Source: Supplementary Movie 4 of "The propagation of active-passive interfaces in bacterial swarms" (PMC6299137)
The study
The authors grow swarms of the rod-shaped bacterium Serratia marcescens (strain ATCC 274; cells about 1 µm wide and 5-7 µm long) on soft agar. They shine intense, UV-containing mercury-lamp light through an aperture to immobilise cells in one compact region, then study the boundary between immobile (passive) and motile (active) cells.

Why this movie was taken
It follows one exposed region and the swarm around it after the light exposure, probably made with the octagonal aperture (the movie's legend does not say). The standard exposure was 60 s; the one used here is not stated. Label-free greyscale, single panel, no fluorescent marker and no velocity overlay; the fine grain is densely packed cells in a layer about one cell thick. 20x objective (NA 0.45). The movie joins 5 s clips taken about 15 s apart, so expect jumps between clips; played at 0.4x real speed. No clock is printed. Scale bar (black, bottom right) 20 µm.

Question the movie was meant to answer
How do the exposed region, its boundary and the surrounding swarm behave over time after exposure?

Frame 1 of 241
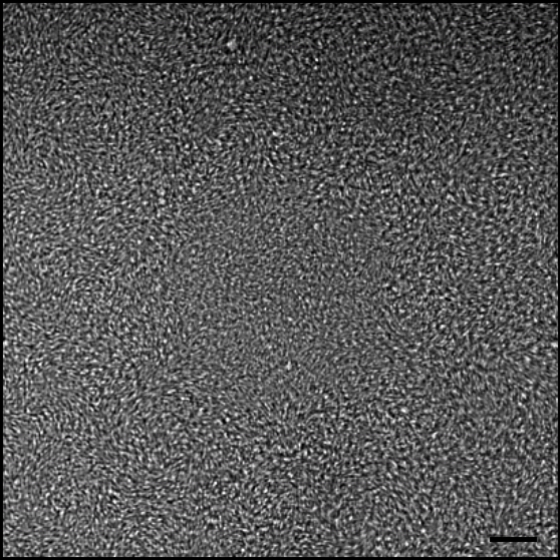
A Serratia marcescens swarm is a crowded sheet of rod-shaped cells moving in a thin liquid film on soft agar. In swarming bacteria generally, each rod is driven by rotary flagella powered by ion flow across its membrane; collisions align neighbours, and the fluid they stir couples them over longer distances, giving short-lived jets and vortices many cells wide. Intense UV-containing light stops this propulsion, probably through oxidative damage and loss of membrane energization, though the movie cannot show the mechanism. The stopped cells become passive obstacles in an otherwise active sheet, so the experiment asks whether they stay jammed together or are loosened and carried away by the cells pushing at their edge.

Here the exposure is already over, and the cells form a continuous layer with no open gap. Around the middle, rods make a coarse, high-contrast texture with locally aligned, curving patches, as expected of a collectively moving swarm. A central patch, very roughly 80-100 µm across, has finer, weaker texture and probably contains the immobilised cells, although a slight difference in focus or layer height could contribute. Its margin is gradual, with no sharp wall or clear octagon. One still cannot show which cells are moving; the following frames must test that.

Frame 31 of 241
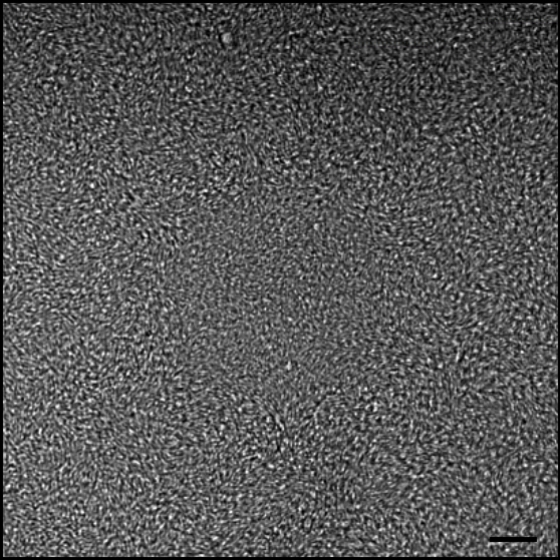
The swarm is in two mechanical states: a jammed core of immobilised cells and a fluid, active sheet around it. Within the central patch, cells keep their places exactly from frame to frame over a region about 94 µm across, so they are not merely out of focus; they have stopped, which confirms the earlier suspicion. The stopped region has a nearly octagonal outline, as expected if it still carries the shape of the light aperture. Outside, the aligned patches of rods are replaced by new ones between successive views, as expected when self-propelled cells continually form and break up short-lived jets and vortices. A bright particle in the active zone wanders a few micrometres back and forth without escaping.

The core neither shrinks measurably nor drifts, but its rim is not rigid: the outermost 2-3 µm of cells are rearranged over the interval, and motion rises from none to the full swarm level across only about 6 µm, roughly one cell length. Dense packing, and perhaps friction with the agar or entangled flagella, probably lets the inner passive cells resist the pushing together, while edge cells, with fewer passive neighbours, are jostled first.

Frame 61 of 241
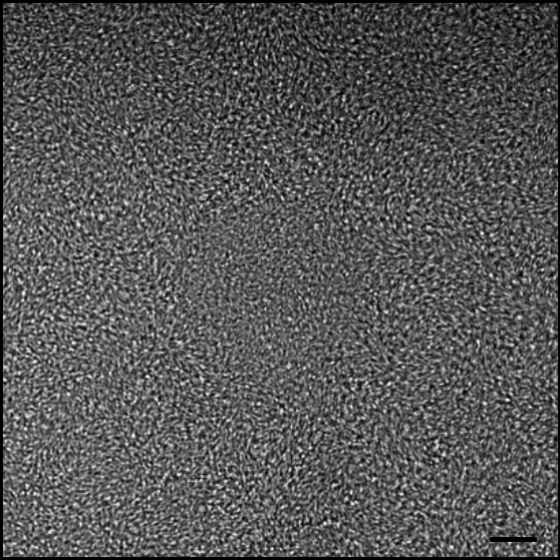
The active swarm has begun to erode the jammed core from its edge, but the loss falls in the unrecorded seconds of a jump between clips. The immobile region is about 93 µm across before the jump and about 80 µm after it, and then holds that size. Near its centre the same cells sit in the same places across the jump, so they have neither resumed swimming nor been carried off as a raft; the octagonal outline, however, has been worn into an irregular one. Outside, aligned patches of rods are repeatedly replaced, right up to the core. The bright particle that had only wandered is gone after the jump, probably swept away, as expected where active cells stir the film.

The edge is fraying most on the side of the core away from the particle's former place, where short notches of moving cells reach a few micrometres into the passive layer. Active rods probably wedge between outer passive cells and drag them loose while the interior, shielded by its neighbours, stays jammed. Recovery of weakly exposed edge cells could look the same.

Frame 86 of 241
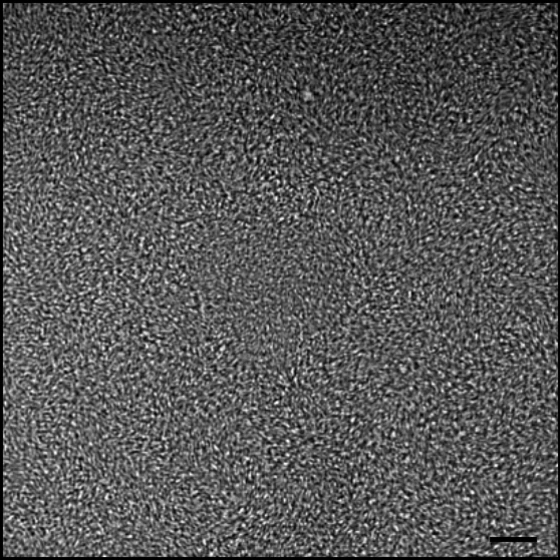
The active swarm has now eaten deeply into the jammed core, again mainly across a jump between clips. The immobile region holds at about 80 µm until the jump and is about 56 µm across after it. Coarse, aligned rods now move in ground that held fine-textured, immobile cells at the previous note, most of all along the lower flanks, so the remnant is roughly three-lobed and has lost the octagonal outline. All sides have retreated, the upper margin included.

The core stays in one central piece, with no sign of fragmentation or of drifting as a raft: the cells at its centre are still recognisable in place. Loss therefore proceeds from the rim inward, which fits removal of outer cells a few at a time. Edge cells have fewer passive neighbours holding them, so collisions and shear from active rods probably align them, pry them out and mix them into the flow. Recovery of swimming by weakly exposed edge cells remains possible, since single cells cannot be followed here, but it would have to have spread well into the exposed area. Farther out, aligned patches keep turning over, and a bright particle has appeared above the core after the jump, probably carried in by the flow.

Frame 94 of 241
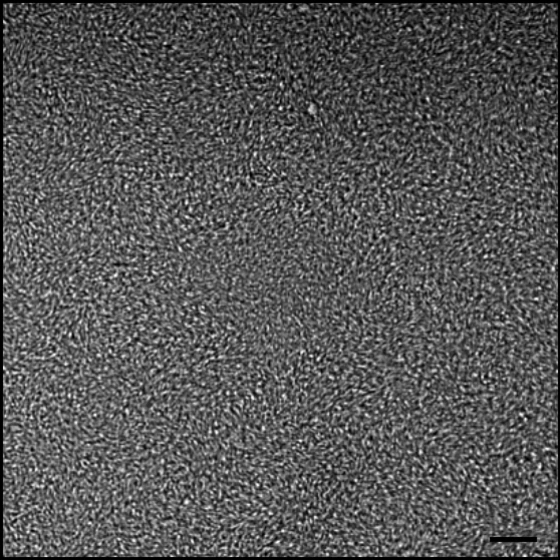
The jammed core holds its ground over this short interval while the active swarm reorganises many times. The fine-textured patch keeps roughly the same size and place, so any further loss from its edge is smaller than the uncertainty of its diffuse margin. In the swarm below and to one side, by contrast, aligned patches of rods are replaced from one view to the next. The two processes therefore run on different timescales: neighbours exchange rapidly among active cells, whereas passive cells are lost slowly, probably because many collisions are needed to free one from its packed neighbours.

The bright particle above the core drifts about 6 µm, mostly toward the core, smoothly and without being flung about by the changing patches around it. It probably averages out many brief pushes, or sits where it couples only weakly to the cells. One particle cannot establish a general inward flow.

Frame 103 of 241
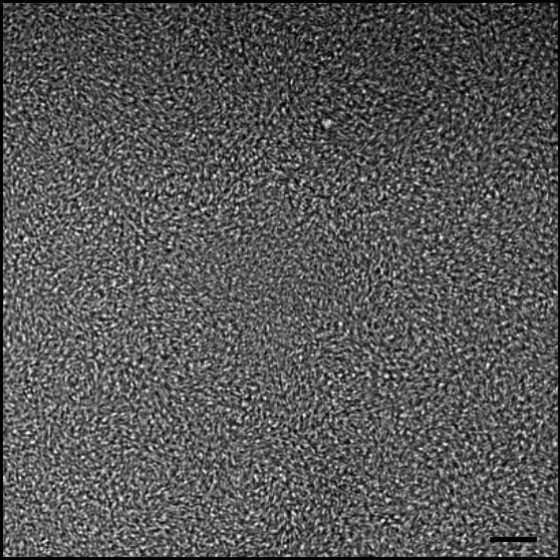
The jammed core persists with no resolvable loss, while the active sheet around it keeps renewing its local order. The fine-textured patch stays in one piece at about the same place and size, and its margin varies no more than it does between neighbouring views. Below and to one side of the core, aligned patches of rods give way to differently oriented ones in almost every view, so the swarm still has vigorous propulsion to spend on the edge. Erosion, if it continues, is therefore probably limited by how rarely a collision frees a packed passive cell, not by a lack of active cells nearby.

The bright particle travels about 9 µm further, again smoothly, but its path now runs obliquely past the core rather than mainly toward it. This weakens the case for a general inward flow; a slow current outlasting individual patches, or weak coupling to the cells, could explain its steadiness.

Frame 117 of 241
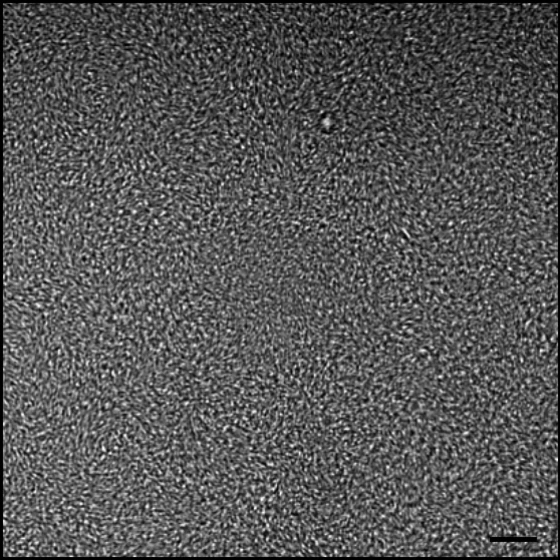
The jammed core again survives without measurable loss, so the passive cells' resistance to the surrounding swarm is persisting. The fine-textured patch remains a single central piece, still roughly 55 µm across, with no displacement or break-up beyond the uncertainty of its diffuse margin. Active rods below and to one side of it keep exchanging one local alignment for another between views, which shows that the swarm has not lost its motility.

The bright particle above the core has stopped its progressive drift: it shifts only about 2-3 µm sideways and then returns almost to where it began. This weakens the earlier suggestion of a slow, lasting current. Its earlier smooth travel was more probably a temporary push from a flow that has since turned or faded, although brief adhesion to the agar or neighbouring cells could also hold it. Either way, the particle gives no evidence that a sustained flow is now driving material into the core.

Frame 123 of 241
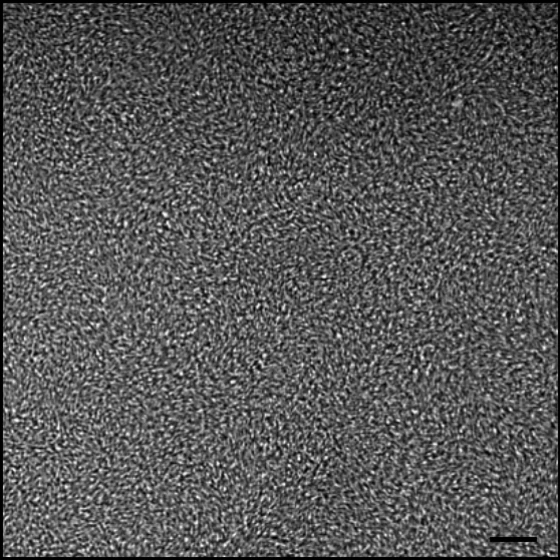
The jammed core has lost its rigidity, but only across a jump between clips. Through most of this interval the fine-textured patch, about 55 µm across, stays put while rods around it exchange alignments and the bright particle creeps about 3 µm toward the core. In the last view, coarse rod texture fills all the ground that was quiet, and its contrast matches the surrounding swarm. None of the cell arrangements that had stayed fixed at the centre can be recognised any more, in place, shifted or turned, so the interior itself has now been rearranged. The swarm outside looks the same before and after the jump, which argues against a focus shift. One view after the jump cannot show how fast the cells there are moving.

The particle above the core has gone, and a dimmer one lies about 55 µm away; if it is the same one, flow carried it there during the unrecorded seconds.

The stability in the last three notes covered only one short clip, so it says little about resistance over longer times. Continued prying-out of edge cells would fit this loss, and a smaller core has proportionally more exposed edge; recovery of swimming remains possible.

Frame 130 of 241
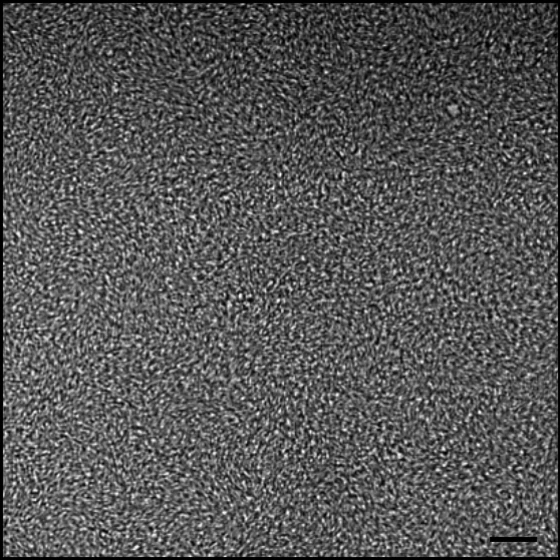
A sluggish remnant of the exposed region survives: the swarm has softened it but not yet absorbed it. Cells in a patch roughly 40 µm across, lying about 10 µm toward the bright particle from the old core's centre, creep at only about an eighth of the rate of rods elsewhere, and in its innermost 15-20 µm the same arrangement can be recognised throughout these consecutive views. Around it, rods reshuffle in every view. The patch is no longer jammed, since its cells shift and shear slowly past one another, and it has the coarse texture of the swarm rather than the fine texture of the old core. A still image therefore makes it look fully overrun when it is not.

The slow cells are probably mostly immobile ones, loosened enough to be pushed along by active neighbours, perhaps with some active rods already mixed in. Exposed cells regaining weak propulsion could look the same, since individuals cannot be followed.

Away from the centre, rod alignments change in almost every view, so propulsion remains vigorous. The bright particle nevertheless creeps only about 3 µm, again suggesting weak coupling to the short-lived flows around it.

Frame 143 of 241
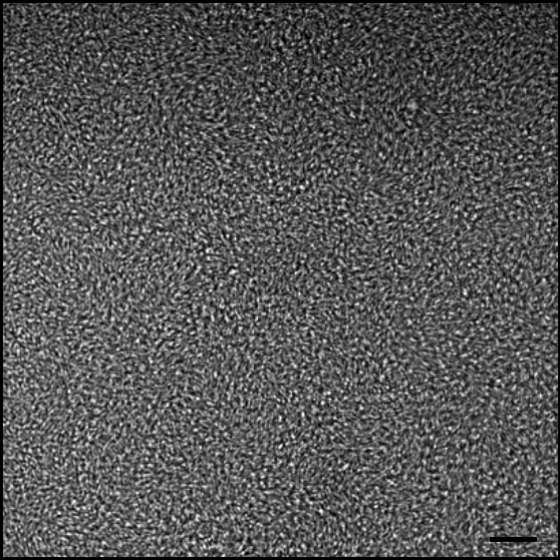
The sluggish remnant persists but is loosening. A patch still close to 40 µm across, on the particle's side of the old core, moves at only about a tenth of the rate of the rods around it, yet its cells keep exchanging places slowly, so that by the end only a faint trace of the starting arrangement remains. It behaves like a slow, deformable crowd rather than a solid: passive cells probably still hinder one another, but no longer lock together. Its edge is broad and gradual, as expected if active rods are mixing into it from all sides. To one side and below, aligned patches turn over in almost every view, so the swarm has kept its propulsion.

The bright particle travels about 17 µm sideways along one fairly straight path, slowly at first and then faster, and it dims on the way, perhaps by changing height in the film. That weakens the suggestion that it couples only weakly to its surroundings: a flow lasting longer than individual rod alignments is probably carrying it. Such transport could also disperse freed passive cells, but none can be followed here.

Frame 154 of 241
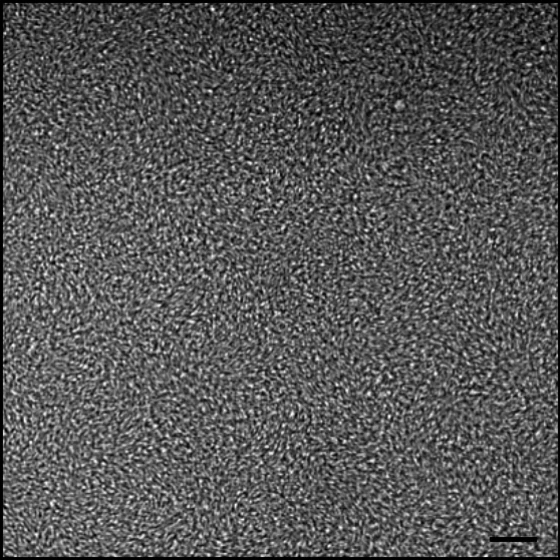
The remnant is giving way gradually rather than holding. The slow patch is still about 35 µm across, but its cells now move at about a fifth of the swarm's rate, up from about a tenth, and its pattern at the end of the interval no longer resembles that at the start. It also shifts bodily by about 1-2 µm, mostly toward the bright particle, something the jammed core never did. Passive cells that have lost their locked packing probably transmit the push of active neighbours and are stirred along with them; weak propulsion returning to exposed cells would look the same. Below and to one side, differently oriented patches of active rods replace one another in almost every view.

The bright particle can be followed throughout, moving smoothly about 6 µm sideways with a shallow bend, more slowly than before. The flow carrying it has probably weakened or turned, while still outlasting individual rod alignments. Its brightness rises and falls, which weakens the idea that its earlier dimming was a steady change of height in the film.

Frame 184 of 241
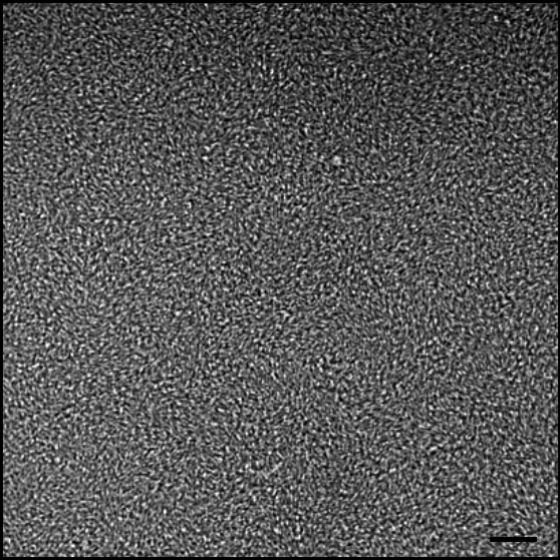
The last sluggish patch dissolves in this interval, and the swarm becomes a single active sheet. At first a remnant still moves at only about a fifth of the surrounding rate, while its slowest part dwindles to roughly 15 µm. After another jump between clips no slow patch is left: rods across the former core move as fast as those outside and form a new arrangement of aligned and curved patches in each view. The final step therefore follows a visible, gradual loosening and was completed in unrecorded seconds. If the exposed cells are still passive, they are probably dispersed too thinly to touch enough passive neighbours and lock together, though recovered swimming would look the same.

The bright particle ends about 35 µm from where it was, nearer the former core. It covers about 10 µm before the jump and about 17 µm across it, then creeps about 8 µm more and almost stops, while the rods around it keep rearranging. Transport by the swarm is therefore intermittent, and this one path toward the centre does not show a general inward flow.

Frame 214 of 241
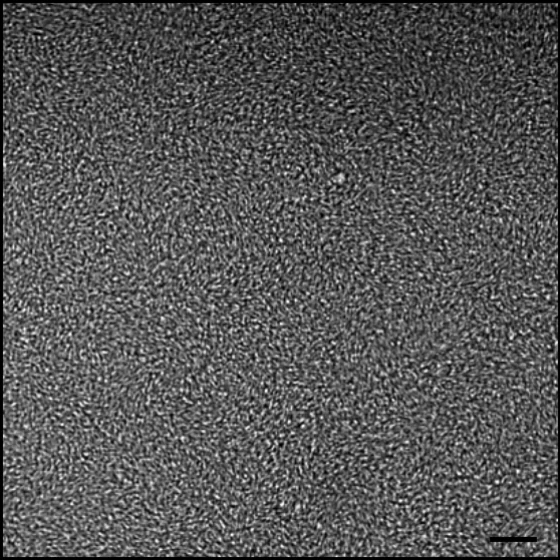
The swarm is holding its mixed, active state: rods keep realigning across and beside the former core, and no quiet patch with fixed features reappears. Beside that ground, toward the particle, rods pass through differing alignments, including broad curved bands midway through the interval that are largely replaced by the end. Such bands fit the short-lived vortices of a dense swarm, although the direction of circulation cannot be read here. Exposed cells that remain passive are therefore probably too dispersed to jam again, but recovered swimming is still not excluded.

The bright particle almost rests at first, then creeps about 5 µm toward the former core, then nearly stops again. Its net shift is only about 7-8 µm, while rod patterns are replaced around it many times. This supports intermittent transport: a large object probably averages out many brief pushes and moves appreciably only when flow stays coherent for longer. Its path again gives no basis for inferring a general inward flow.

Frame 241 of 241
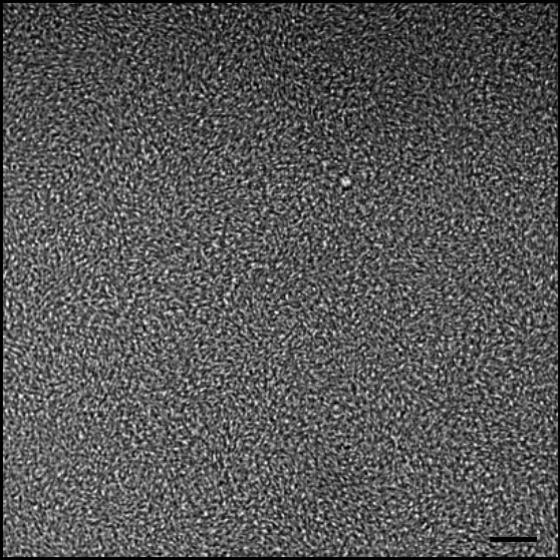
The swarm ends the recording as one mixed, active sheet, with the jammed core still lost. On the side away from the particle, rods pass from one set of aligned and curved bands to another in every view, and the former core likewise shows a new arrangement and no fixed, fine-textured or sluggish patch. The bright particle drifts about 4 µm sideways, slows, then reverses and travels about 6 µm back, ending only some 3 µm from its start. It dims near the turn and brightens again, probably by tilting or changing height. This reversal fits pushes from flows that keep changing direction, not a steady current.

Over the whole movie, the active swarm wore away a cohesive passive core from its edge while the interior stayed locked in place; the last part then softened into a slowly creeping patch before merging with the swarm. Most of the shrinkage fell between clips. Dispersal of immobile cells is the likelier reading, since the centre stayed motionless as the margin advanced past much of the exposed area, but recovery of exposed cells, edge first, could give the same pattern.

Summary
A *Serratia marcescens* swarm is a crowded sheet of flagellated rods whose collisions and stirred fluid create short-lived aligned patches. Light exposure left a cohesive core of immobile cells inside this active sheet. The core began as a nearly octagonal region about 94 µm across (frames 1-42), was about 80 µm in the second clip (frames 43-82), and was a three-lobed remnant about 56 µm across in the third (frames 83-122). Its centre stayed locked in place throughout. In the fourth clip (frames 123-162) no rigid core was left, but a patch about 40 µm across, with ordinary coarse texture, crept at about an eighth of the swarm's rate and slowly loosened. From frame 163 onward the former core moved like the rest of the swarm.

No clock is printed. Jumps at frames 42-43, 82-83, 122-123 and 162-163 separate four 40-frame clips and one longer final run. If clips start about 15 s apart, rigidity was lost within about 45 s and the sluggish remnant within about a minute. Size hardly changed within the first three clips, so most of the shrinkage was not recorded. Active rods probably pried passive cells loose and dispersed them; surrounding motility never visibly weakened.

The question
The movie answers most of it. The exposed region starts as one immobile patch, shrinks from its margin while its centre neither drifts nor breaks up, softens into a creeping patch, then merges with the swarm and does not return through frame 241. Its boundary moves inward and roughens: the transition from still to fully moving cells widens from about 6 µm to about 11 µm, and notches of moving cells cut in, deepest on one flank. The surrounding swarm keeps exchanging local alignments throughout and comes to occupy the former core.

The movie does not show how individual cells leave, because the main losses fell between clips and single cells cannot be followed. Erosion with mixing is my preferred reading. The study's continuous movie of another exposure likewise shows an immobile region shrinking inward once the light is off, and its legend says cells inside remain immobile. Recovered swimming, starting at a weakly exposed edge, is less likely but not excluded here.

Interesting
First, the core loses about 7 µm of radius between the first two clips and 12 µm between the next two, or roughly 0.5 and 0.8 µm/s if clips start 15 s apart. Such speeding up would fit a smaller, rougher edge that holds its cells less well. Confidence is low: there are only three sizes, and in the study's continuous movie of another exposure the radius falls more nearly steadily. Continuous recording of differently sized cores would test whether edge speed depends on curvature; mixing fluorescently labelled cells into the swarm would separate dispersal from recovery.

Second, jamming and fine texture go together, but slowness and fine texture do not. Immobile cells show weaker contrast, over the same area that is motionless, while the creeping patch of the fourth clip looks like active swarm. Texture may therefore report how cells are packed or tilted, or the film's thickness, rather than their speed. The difference is clear, its cause unknown. Higher magnification with focal stacks, before and after exposure, would help.

Third, the bright particle drifts, pauses and reverses, at its fastest about as quickly as the rods around it, suggesting that some flows outlast local rod alignments. The intermittency is clear, but absolute speeds are uncertain because the interval between frames is not stated, and this may not be the same particle throughout. Many tracer beads, with cell velocity measured alongside, would test this.

